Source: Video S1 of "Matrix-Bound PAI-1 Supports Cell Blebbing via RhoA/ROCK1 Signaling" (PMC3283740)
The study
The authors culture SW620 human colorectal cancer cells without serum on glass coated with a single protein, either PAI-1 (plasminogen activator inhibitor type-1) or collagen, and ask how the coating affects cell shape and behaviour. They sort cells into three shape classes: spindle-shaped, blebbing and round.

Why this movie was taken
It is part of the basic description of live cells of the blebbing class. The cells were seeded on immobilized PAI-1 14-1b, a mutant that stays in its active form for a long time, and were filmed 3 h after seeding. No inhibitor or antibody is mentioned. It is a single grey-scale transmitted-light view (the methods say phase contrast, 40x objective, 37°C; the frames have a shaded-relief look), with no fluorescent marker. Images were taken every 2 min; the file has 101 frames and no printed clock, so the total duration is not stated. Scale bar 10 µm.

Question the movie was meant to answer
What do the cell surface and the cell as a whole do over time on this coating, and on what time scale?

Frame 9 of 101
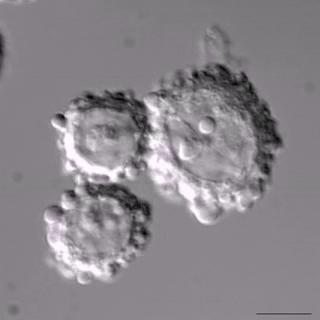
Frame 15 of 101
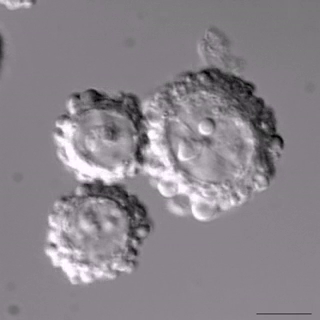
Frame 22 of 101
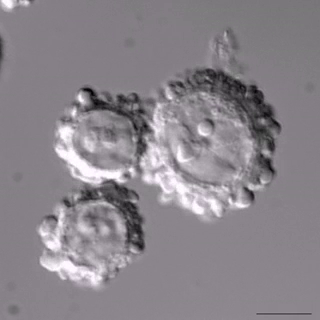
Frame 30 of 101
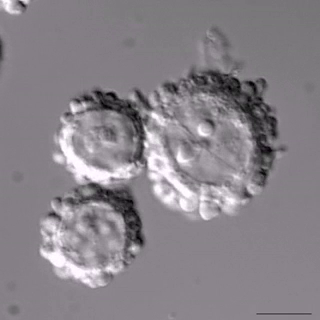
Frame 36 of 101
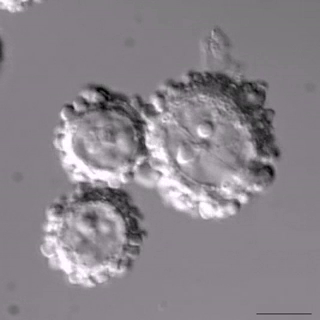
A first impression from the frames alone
Blebs rise fast but retract over many minutes, so many seem to linger with a cortex that contracts slowly. Frames show: the roughly 5 µm bulge on the largest cell inflates mostly within one step before frame 9, is still out at frames 12, 15 and 18 while slowly shrinking, and is replaced by knobs by frames 21-22. The notes' measurements on the smaller cells give about 4 min to rise and 14 min to fall. Established knowledge: blebs are usually described as retracting within one to a few minutes. Inference: a new cortex may assemble but generate little net contraction, be opposed by sustained pressure, or be limited by removal of surplus membrane. This could be a distinct, slow blebbing mode on this coating, but the claim rests on the stated 2-min interval and on a sampling rate that undercounts fast blebs.

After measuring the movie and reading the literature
Slow-looking blebs probably reflect a mislabelled movie clock
Bulges on these three cancer cells swell abruptly and shrink gradually over many movie frames, but two drifting specks in the same movie suggest that frames were taken seconds apart, not every two minutes, so the shrinking is probably ordinary in speed.

The deciding test, reading the original acquisition times, could not be run: only decoded frames exist. What follows is indirect.

Blebs are bulges that form when membrane is pushed off the cell's contractile cortex; a new cortex assembles beneath and pulls them back. The first reader saw bulges that rise in a step and linger, and proposed a slowly contracting cortex on PAI-1.

The shape of the event is real. The large lower bulge appears at frame 8, is out by frame 9 and shrinks as one body until about frame 21. In 99 bulges on 3 of 3 cells the half-rise averages 2.2 frames and the half-fall 5.9. Static dust rules out stage drift. No cortex or myosin is labelled, so mechanism is untested.

The slow part depends wholly on the printed 2 min per frame. Two floating specks offer a clock: both specks that I could follow (12 and 9 steps) moved only 2.6 and 1.5 um root-mean-square per frame while changing focus. A free 1-um speck takes about 1-8 s for that; in two minutes it would move 10-18 um. In Video S8, also labelled 2 min, many specks come and go between frames, and the one blebbing cell looks different each time: neighbouring frames correlate at 0.25, against 0.90-0.91 in two S1 cells.

Several results weaken this. Speck size and height are unmeasured; a 3-um speck with ten-fold drag would fit 120 s in one of the two tracks (p = 0.11; 0.0003 in the other). Briefer specks in S1 were not followed, and hand-linking favours short steps. Some S8 bodies also stay put for 2-3 frames. An automatic linking test did not separate the movies. S8 is one cell at 16 h, not 3 h.

The paper calls S1 a 'quick process', like earlier reports, which sits badly with 12-min half-falls; its Methods give 30 s to 4 min for 5 min to 19 h. A few seconds per frame would fall below that range, so the true interval stays unknown. A related SW620 study, whose first author is thanked here, filmed blebbing every 3 s; a link is only a guess.

At a few seconds per frame the timing is ordinary: published blebs grow in 8-30 s and retract in 22 s to 2 min, and DLD1 colorectal blebs expand faster than they retract.

At about 85%, the interval label is wrong for S1. No slow blebbing mode is shown, and rates should not be taken from S1 with its printed legend.

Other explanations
1. Legend right; truly slow blebs at 3 h on PAI-1 (about 10%, including slow apoptosis-like retraction). For: legend states 2 min; apoptotic stem-cell blebs retract about three times slower than dynamic ones, some not by 6 min; the against-items above. Against: the two specks; fast turnover in the one S8 cell; 'quick process'; no cleaved caspase-3 on PAI-1 at 19 or 24 h, not tested at 3 h.
2. Many short blebs at one site, undersampled at 2 min (about 2%). Against: the frame 9-21 bulge shrinks smoothly in place (1 of 1 followed by eye); most falls are uniform at 4-8 frames.
3. Something else, such as a different interval of tens of seconds, which would still be shorter than stated but would leave half-falls of a few minutes (about 3%): 30 s per frame is allowed for 2-3 um specks in a check (p = 0.03 and 0.25 for the first speck; 6e-5 and 0.001 for the second).
4. Focus, drift or compression making the asymmetry: rejected by static dust and 99 events on three cells.

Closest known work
Nearest: PMC6414319 (opened): stem-cell dynamic blebs 8 s up, 22 s down; apoptotic 7 s and 64 s. Same up/down ratio; different cells and coating. PMC4632591 (opened): expansion 10-30 s, retraction 1-2 min. PMC7817837 (opened): human colorectal DLD1 blebs expand much faster than they retract; closest in cell type. PMC3492328 (opened): DIC movies of untreated, strongly blebbing SW620, every 3 s for 20 min; its first author is thanked in the source paper; no bleb timing in passages read; a shared setup is a guess. PMC9337749 (opened): growth in tens of seconds. PMC5363831 (opened): LS174T colon cells at 20-s intervals. Left as new: no biology, only the doubt about this movie's printed interval.

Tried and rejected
Automatic nearest-neighbour linking of specks in S1 versus S8 did not separate them, with detections largely on cell edges; this test counts as inconclusive, not as support. A cleaner S8 window still included edge detections, so its link fractions are not used; the S8 speck statement rests on viewing it. Container metadata were not available. S6 and S7 were rejected as bleb controls for too little blebbing.

